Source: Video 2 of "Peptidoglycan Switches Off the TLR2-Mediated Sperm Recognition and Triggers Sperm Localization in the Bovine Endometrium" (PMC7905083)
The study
The authors test how traces of bacterial cell-wall components, such as peptidoglycan (PGN, a natural TLR2 ligand), affect the interaction of bull sperm with the bovine endometrium (uterine lining), using cultured epithelial cells and intact tissue explants.

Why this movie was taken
It is the PGN condition in a set that also has sperm on untreated tissue. A fresh endometrial explant from a pre-ovulatory cow uterus was exposed to PGN (10 pg/ml) for 3 h, then given 5 million washed, pooled, frozen-thawed sperm pre-stained with JC-1. JC-1 is a mitochondrial dye that lights up the sperm midpiece (red); the tissue itself is not labelled. Single panel, epifluorescence on a temperature-controlled plate, 200x; focus was adjusted during recording. The explant has gland openings and surface epithelium between them, but neither is marked in the frames. Videos were taken 5 min and again 30 min after sperm addition; which time this file shows is unsure. No clock or scale bar is visible; the frame interval is not stated.

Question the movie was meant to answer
Where are the sperm on PGN-exposed endometrium, and how do they behave there?

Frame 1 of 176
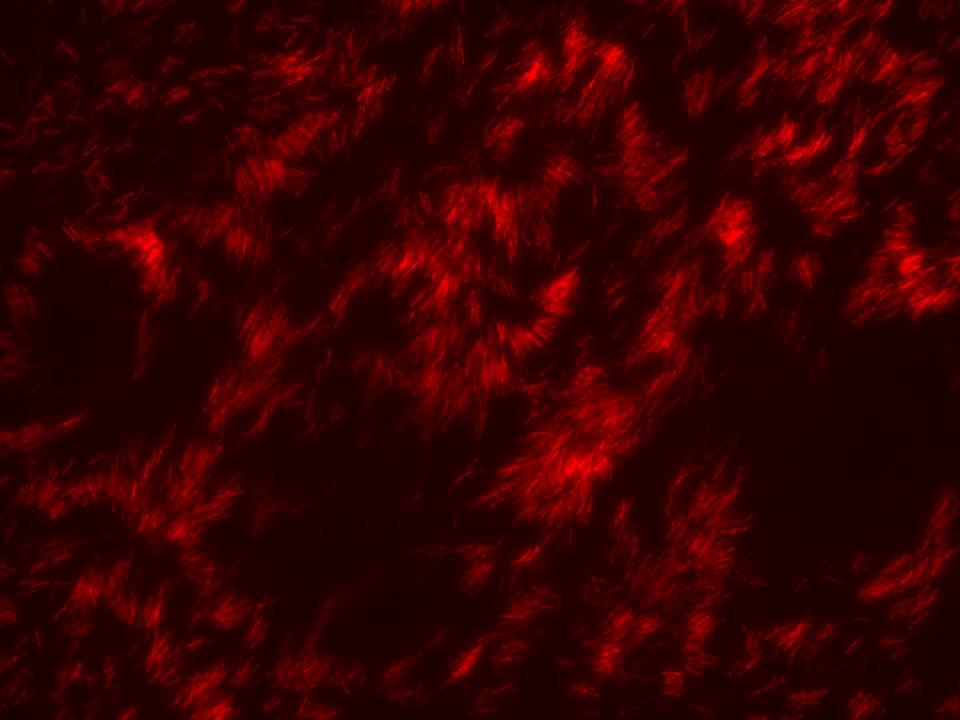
Bull sperm are meeting the uterine lining here, on an endometrial explant whose surface epithelium dips into tubular glands. In cattle, other work shows that sperm swim smoothly over this surface and some enter glands (PMC10766357), and that epithelial TLR2 senses sperm and starts a weak, transient inflammatory response that helps clear them (PMC10174305). PGN is also a TLR2 ligand, so three hours of trace exposure may change how the epithelium receives sperm; the movie asks where they settle and how they move.

Sperm are already abundant but very unevenly spread. JC-1 marks only the midpiece, so each short rod is one sperm's mitochondrial sheath, and its bright aggregate signal suggests that many have kept membrane potential after thawing. Many midpieces lie side by side in dense bundles. Near the centre an arc of them fans around a dark hollow, and midpieces also rim a second, larger rounded hollow across the field from the largest dark area. That arrangement would fit sperm held by their heads against a curved epithelial edge, possibly a gland mouth or fold, though crowding or co-directed swimming could also align them. At one edge, sperm are sparser and point in varied directions. The large dark areas may be sperm-poor, or tissue outside the focal plane; one of them holds a faint, blurred arc of signal, which suggests that its surface lies out of focus. One frame cannot separate beating, attached and immotile sperm.

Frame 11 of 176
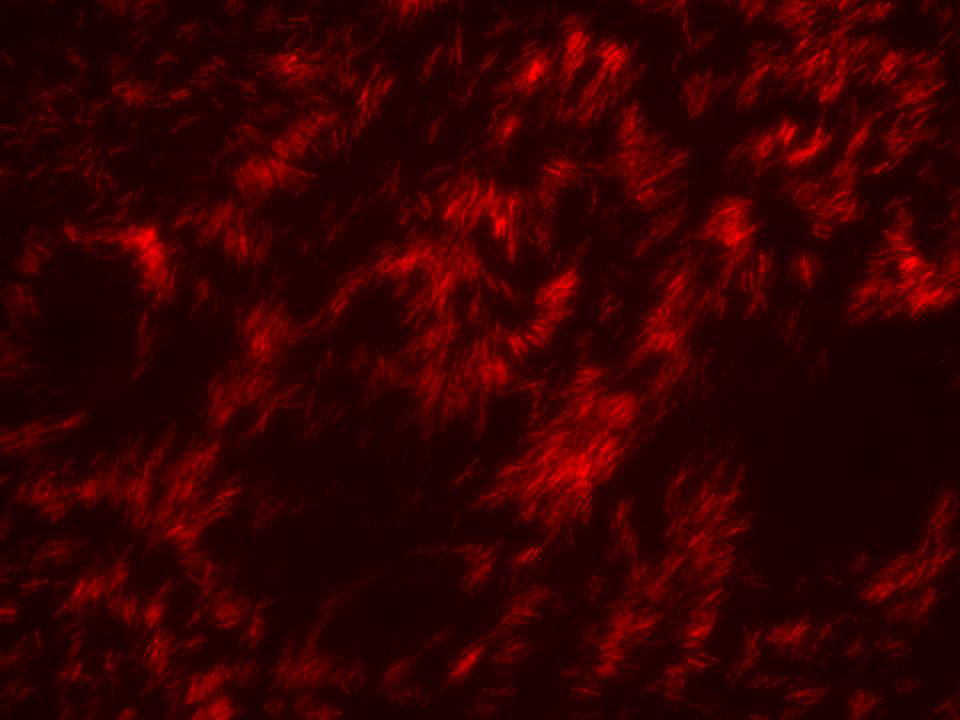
Most of the sperm in the dense groups are staying put on the epithelium while still moving, as expected of live cells held at the head. The bundles and the fan around the central hollow keep their place and shared direction, yet the individual midpieces inside them shift and change angle from frame to frame. Swimming in one direction would have carried these groups forward, so that explanation from the first note is now weaker. Dynein-driven flagellar beating probably swings each midpiece about a fixed or trapped head. Crowding could also confine them, and one sperm replacing another cannot be excluded, since single cells are hard to follow in the bundles.

In the sparser area near one edge, the pattern of single midpieces is rearranged more, which suggests that some sperm there are free to swim or turn. The large dark areas gain no visible sperm. Whether the hollow is a gland mouth, and whether PGN influences this retention, remains open.

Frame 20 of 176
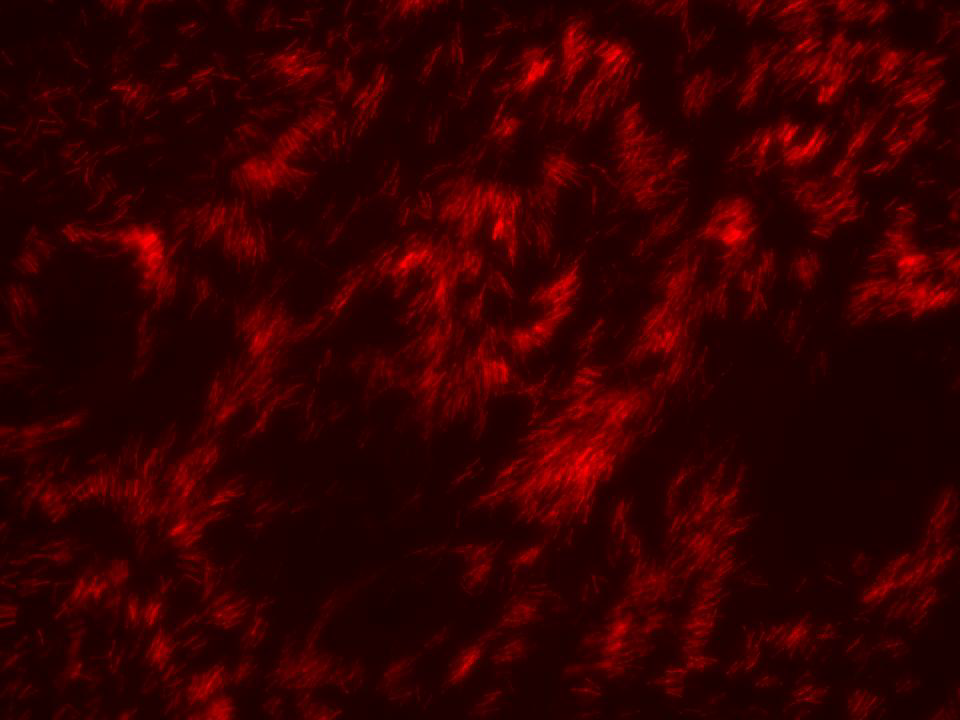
The sperm groups are still held in place while their cells keep beating, with no net gain or loss over the epithelium. Around the central hollow, the crescent of midpieces stays on the same curve, but the rods at its lower end, first separate and evenly spaced like comb teeth, change angle and merge into a denser band. A similar comb of parallel midpieces becomes distinct in a group beside a dark area nearer the tissue's sparse side. Neighbours thus often lie at nearly the same angle as they shift, which probably reflects heads lined up along one edge and flagella pushing on each other through the fluid. True synchrony cannot be judged without the frame interval, and small focus changes could also merge or separate rods.

Dynein-driven beating needs ATP, so the continuing motion indicates living, energised cells, beyond what JC-1 alone shows. The persistent crescent supports anchoring or trapping at a curved surface, but does not identify a gland.

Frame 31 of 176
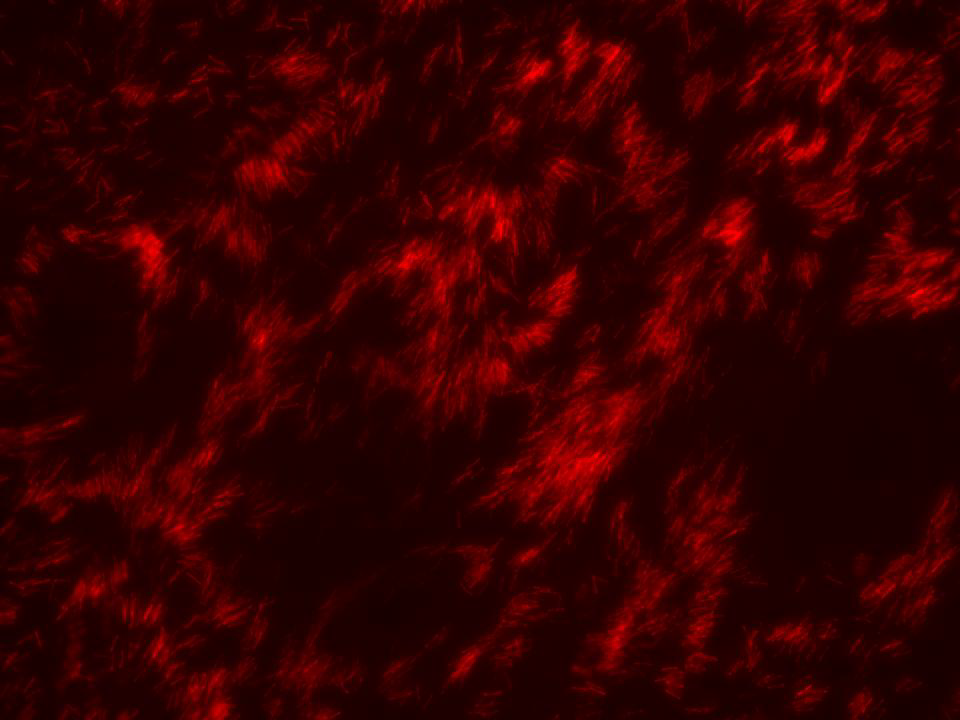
The sperm remain held in their groups and keep beating, with no visible gain, loss or migration along the epithelium. At the lower end of the crescent beside the central hollow, midpieces separate into a comb and then crowd together again, while the crescent stays on its curve. The merging described in the last note was therefore a passing phase of this motion, not lasting compaction. Such reversibility is what flagella swinging about held heads would produce, since each midpiece returns to nearly the same place; a focus change should have altered neighbouring groups together, yet their outlines hold.

The comb beside the dark area near the sparse side becomes less distinct, while another group farther up that side shows clearer parallel rods, so groups probably beat on their own rather than in one tissue-wide rhythm. In the sparse area, single midpieces still rearrange, leaving mobile sperm likely there. Without visible heads, binding cannot be told from physical trapping.

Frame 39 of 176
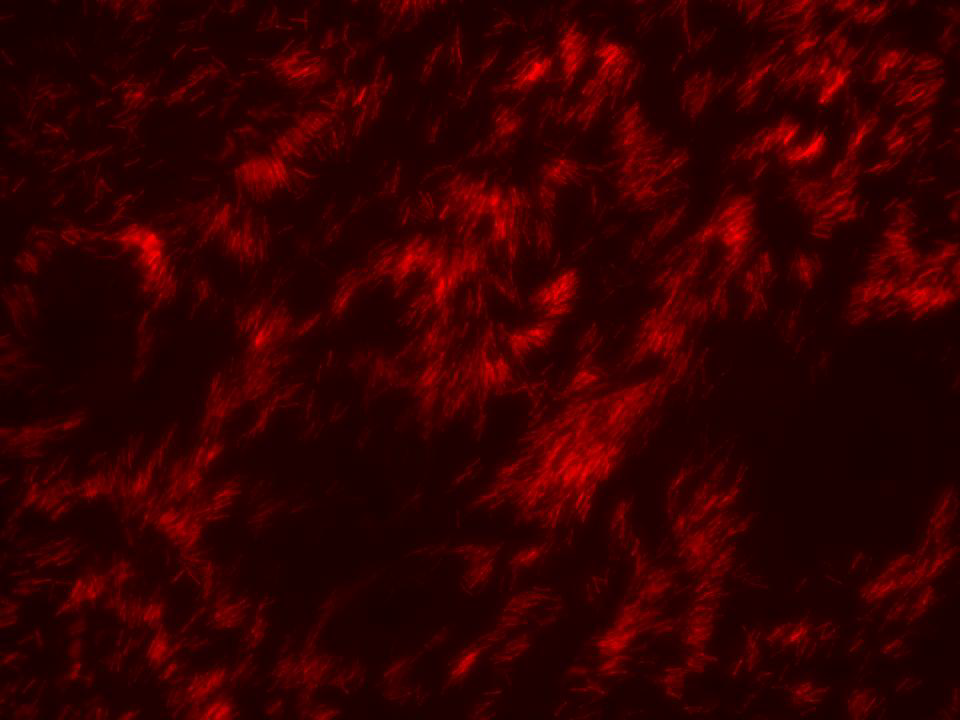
The largest dense group, just below the central hollow, now shifts collectively, while most other groups keep beating in place. Its upper border was ragged; late in the interval, within a few frames, it becomes a straight, sharp edge. The midpieces along it lie more nearly parallel and reach toward the neighbouring group, and the bright patch lower in the bundle evens out. That neighbour's upper end also draws out into a longer streak, whereas the crescent beside the hollow barely changes.

Group outlines are therefore less fixed than the last note implied. Tightly packed flagella probably push on each other directly and through the fluid, so many midpieces can swing to a shared angle while their heads stay held. Some cells may instead have slid along the bundle, and a small local tissue movement is possible; a field-wide focus change fits poorly, because the crescent stays equally sharp. The bundle does not leave its site, so retention still holds, and the large dark areas remain without visible sperm.

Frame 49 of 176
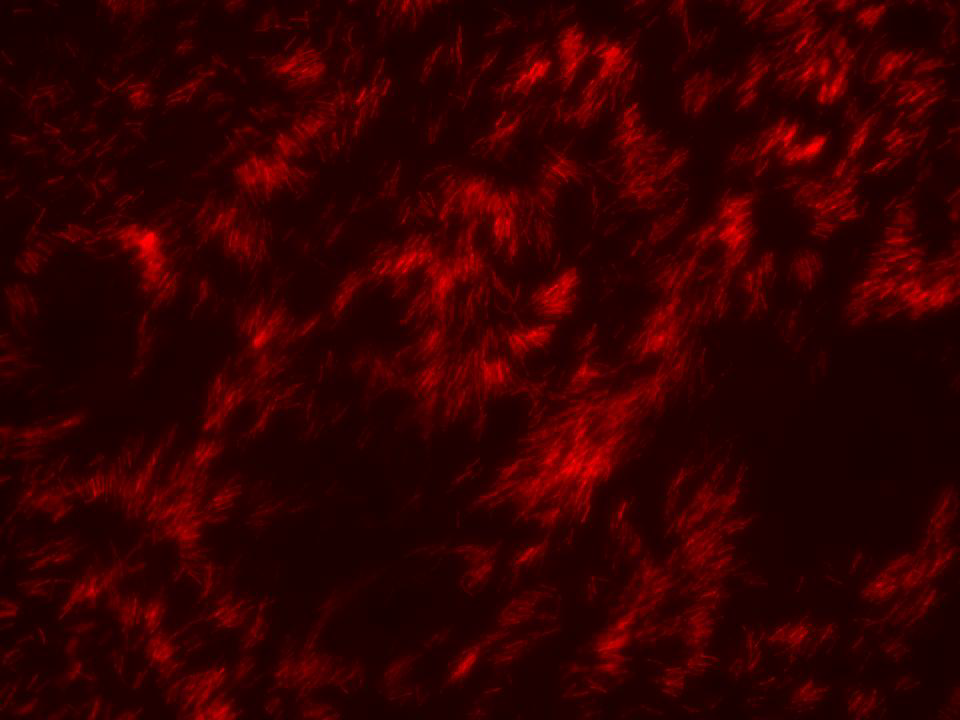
The largest sperm bundle, below the central hollow, loses its straight border while staying at its site, and its upper midpieces join the neighbouring strand. The border softens and breaks over the first half of the interval and is ragged again by the end, as midpieces there splay and the bright patch re-forms in the bundle's core. As this happens, the bundle's upper end tapers into the strand's lower end, with contact strongest near frame 46, so the two groups press on each other directly. The sharp edge was a passing state. This favours flagella swinging together around held heads over cells sliding away along the bundle; a local tissue movement that relaxed back remains possible.

The crescent keeps its curve, and in the last frame or two its midpieces crowd into two tufts with a narrow dark gap between them. So brief an opening suggests that neighbouring flagella lean apart toward local shared angles, although loss of a few cells from the gap cannot be excluded. Parallel combs also sharpen in the group at the sparse side of the large dark area, out of step with the main bundle. The dark areas gain no visible sperm.

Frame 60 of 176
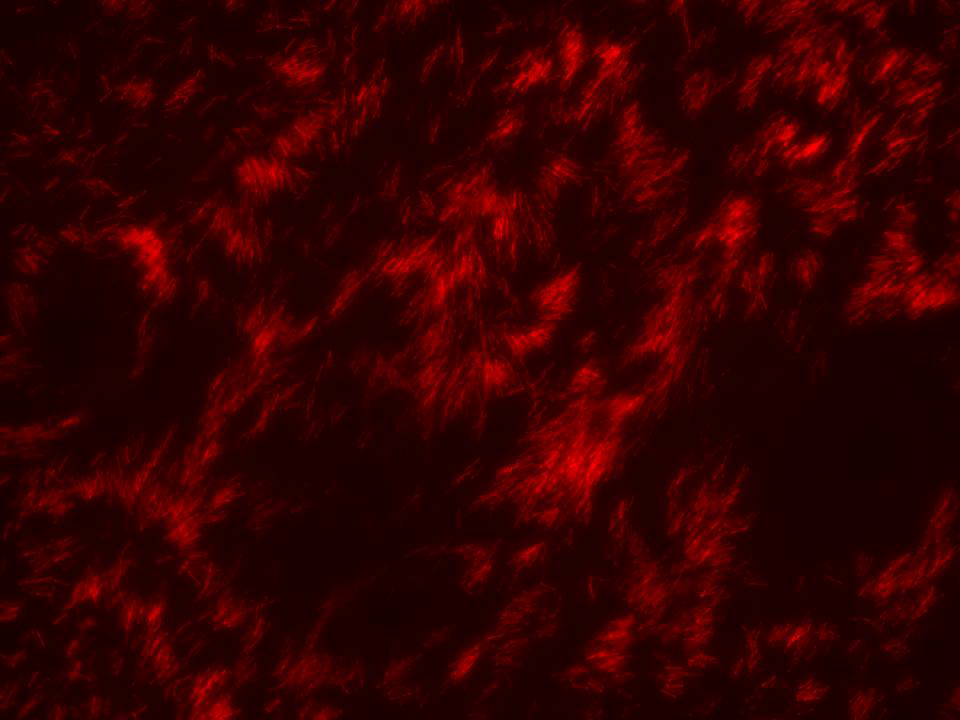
The held sperm keep regrouping without leaving, and the gap in the crescent beside the central hollow now largely closes. Early in the interval its two tufts spread into a nearly continuous row of separate, comb-like midpieces along the same curve; these later crowd together again, but the earlier wide gap does not return. This favours flagella leaning apart and back around held heads over loss of cells from the gap, although newly arrived sperm could also have filled it.

The largest bundle gathers again at its upper end. Its midpieces there first thin and spread, then draw into a compact, brighter tip with a short, well-defined border, and a darker space separates part of it from the neighbouring strand. Mutual pushing and flow between crowded flagella probably drive this shift, though local sliding or slight tissue movement remains possible. The repeated gathering and loosening suggest sustained beating under retention; whether PGN contributes cannot be judged here.

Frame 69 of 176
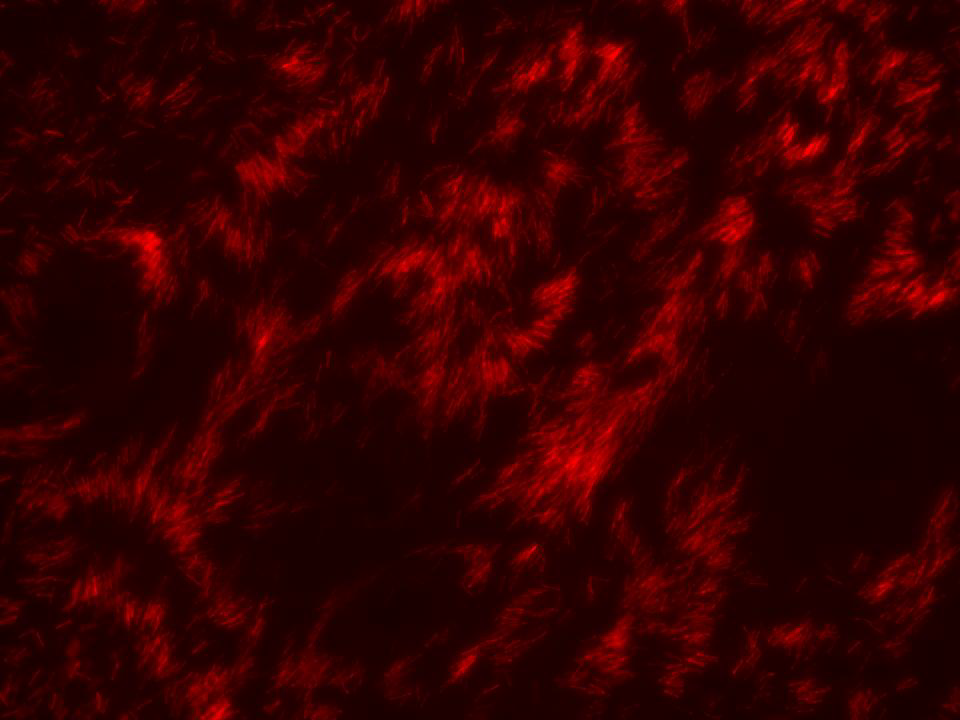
The sperm stay held but keep realigning, and the largest bundle below the central hollow leans into the neighbouring strand again. Its compact upper tip, with the short straight border, loosens early; its midpieces then draw out along the strand until the two form a nearly continuous stream, with a dark slit still between them higher up. The two had also been joined around frame 46 and partly separated since, so this contact is recurring. Beating flagella of both groups probably press toward a shared angle where they meet. Because midpieces overlap there, some sperm sliding across cannot be excluded, but the bundle's core stays at its site.

The crescent breaks into two tufts with a narrow gap midway, then ends as an evenly spaced comb on the same curve. A gap that reopens and closes again, without the row shortening, further favours leaning flagella around held heads over repeated loss and replacement of cells. Parallel midpieces also become clearer in the group bordering the large dark area, which still gains no visible sperm.

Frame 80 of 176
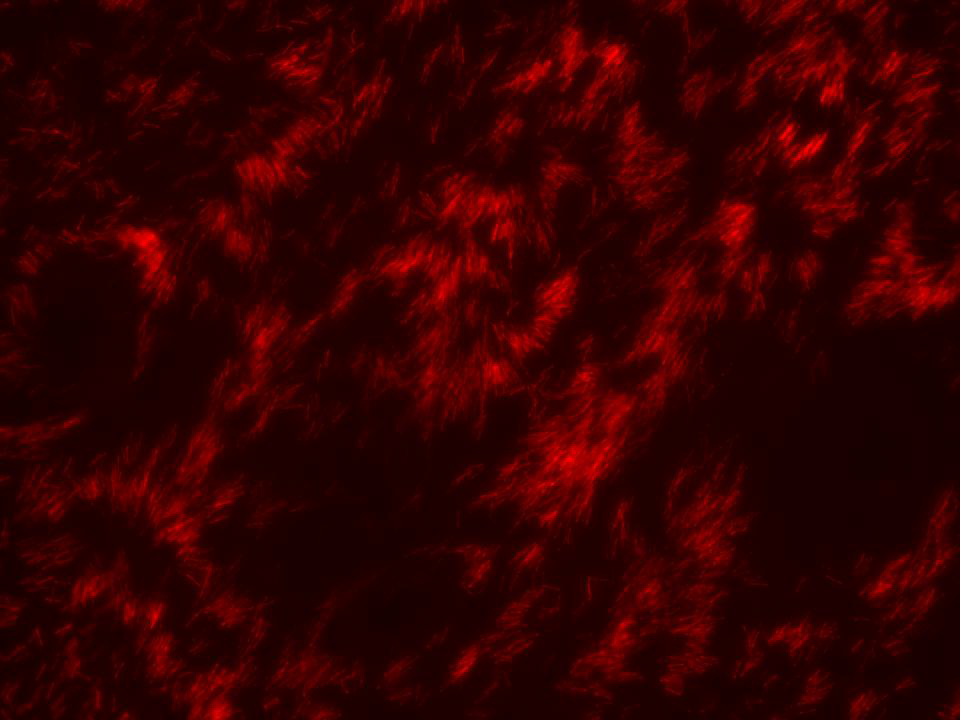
The largest sperm bundle pulls back from the neighbouring strand and gathers again, so the stream that joined them was another passing state. The stream persists early in the interval; then, within a few frames, the bundle's upper midpieces bunch into a broad block with a sharp border facing the strand. A small dark gap opens inside the block and partly fills by the end, while the core stays at its site. This is at least the third gathering here since the straight edge first appeared, and such recurrence fits crowded flagella leaning together and apart around held heads better than sperm steadily sliding into the strand. Some exchange of cells, or a slight rocking of the tissue, still cannot be excluded.

The crescent splits into two tufts, refills as a comb, then begins to loosen again on the same curve. It and the bundle keep changing shape at different moments, as expected of local coupling between neighbours. The dark areas still gain no visible sperm.

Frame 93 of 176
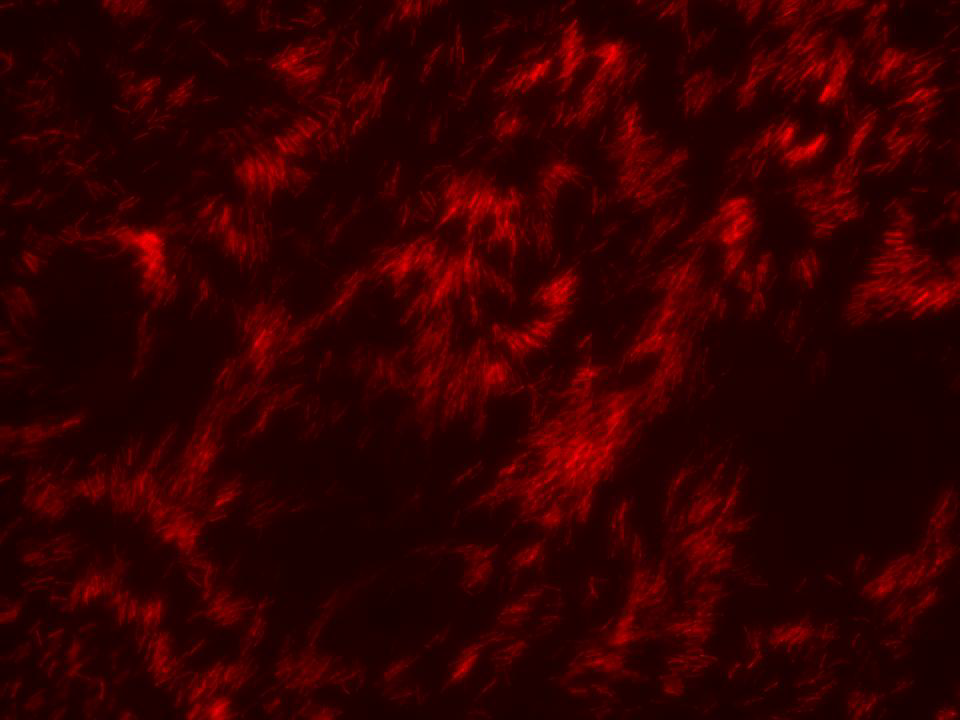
The sperm remain held at the same sites and keep beating, and the interval brings regrouping but no visible arrival, departure or migration in the dense groups. The largest bundle below the central hollow stays gathered instead of streaming back into the neighbouring strand. A dark slit still separates their upper parts, while lower down their midpieces remain in contact. In the crescent, midpieces spread into a comb and crowd again on the same curve, ending as a dense upper tuft above a looser lower row.

A compact group beyond the strand, beside the large dark area, opens a small dark gap in its core late in the interval while its outline holds. Its flagella probably lean apart around held heads, as in the crescent, though a few lost cells would look similar. The JC-1 signal has slipped slowly, by about 6% across the field since the start. That drift is smooth and probably reflects bleaching or lamp decline, so it does not show a loss of mitochondrial potential. The large dark areas still gain no visible sperm.

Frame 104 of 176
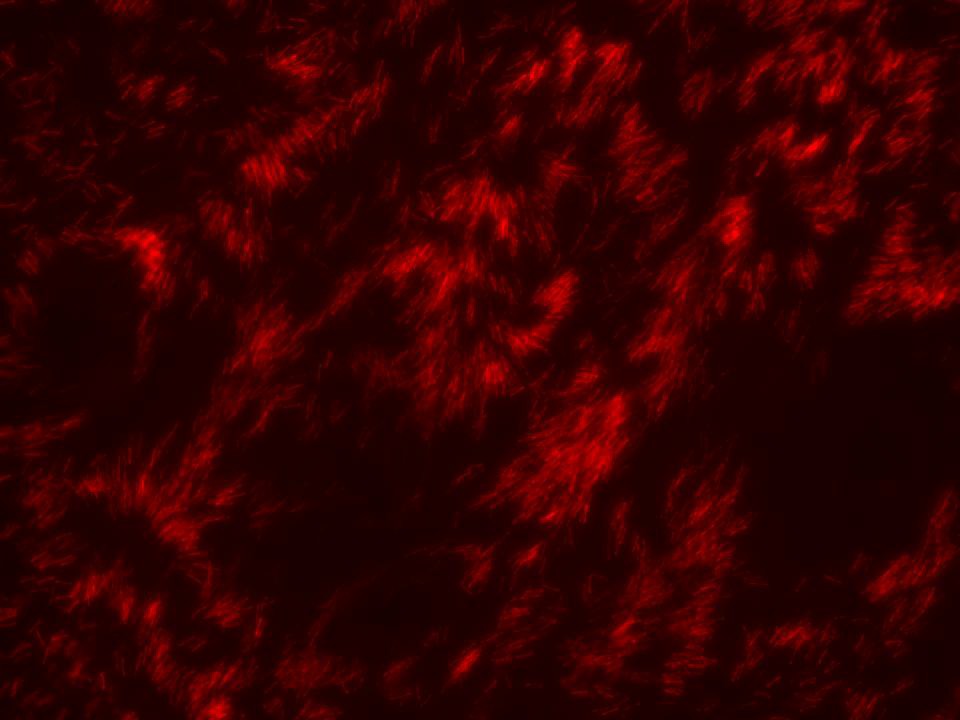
The held sperm continue to regroup in place, and the small gap in the compact group beyond the strand closes only briefly. Its midpieces still part around a dark core through about frame 100, swing together to fill it for a few frames, then part around a slit again by the end, all within the same outline. Such quick filling and reopening favours flagella leaning apart and back around held heads over lost cells, although replacement cannot be excluded.

The largest bundle draws clear of the neighbouring strand lower down too, where the two had stayed in contact. Its upper midpieces gather into a block with a sharp border facing the strand, loosen slightly, then tighten again, while the core keeps its site. Its contact with the strand is thus intermittent, probably depending on which way the crowded flagella lean.

The crescent stays on its curve as a dense upper tuft joined to a lower comb. On the sparse side, a band of midpieces becomes a more continuous comb, suggesting that local alignment is common across this epithelium. The dark areas still gain no visible sperm.

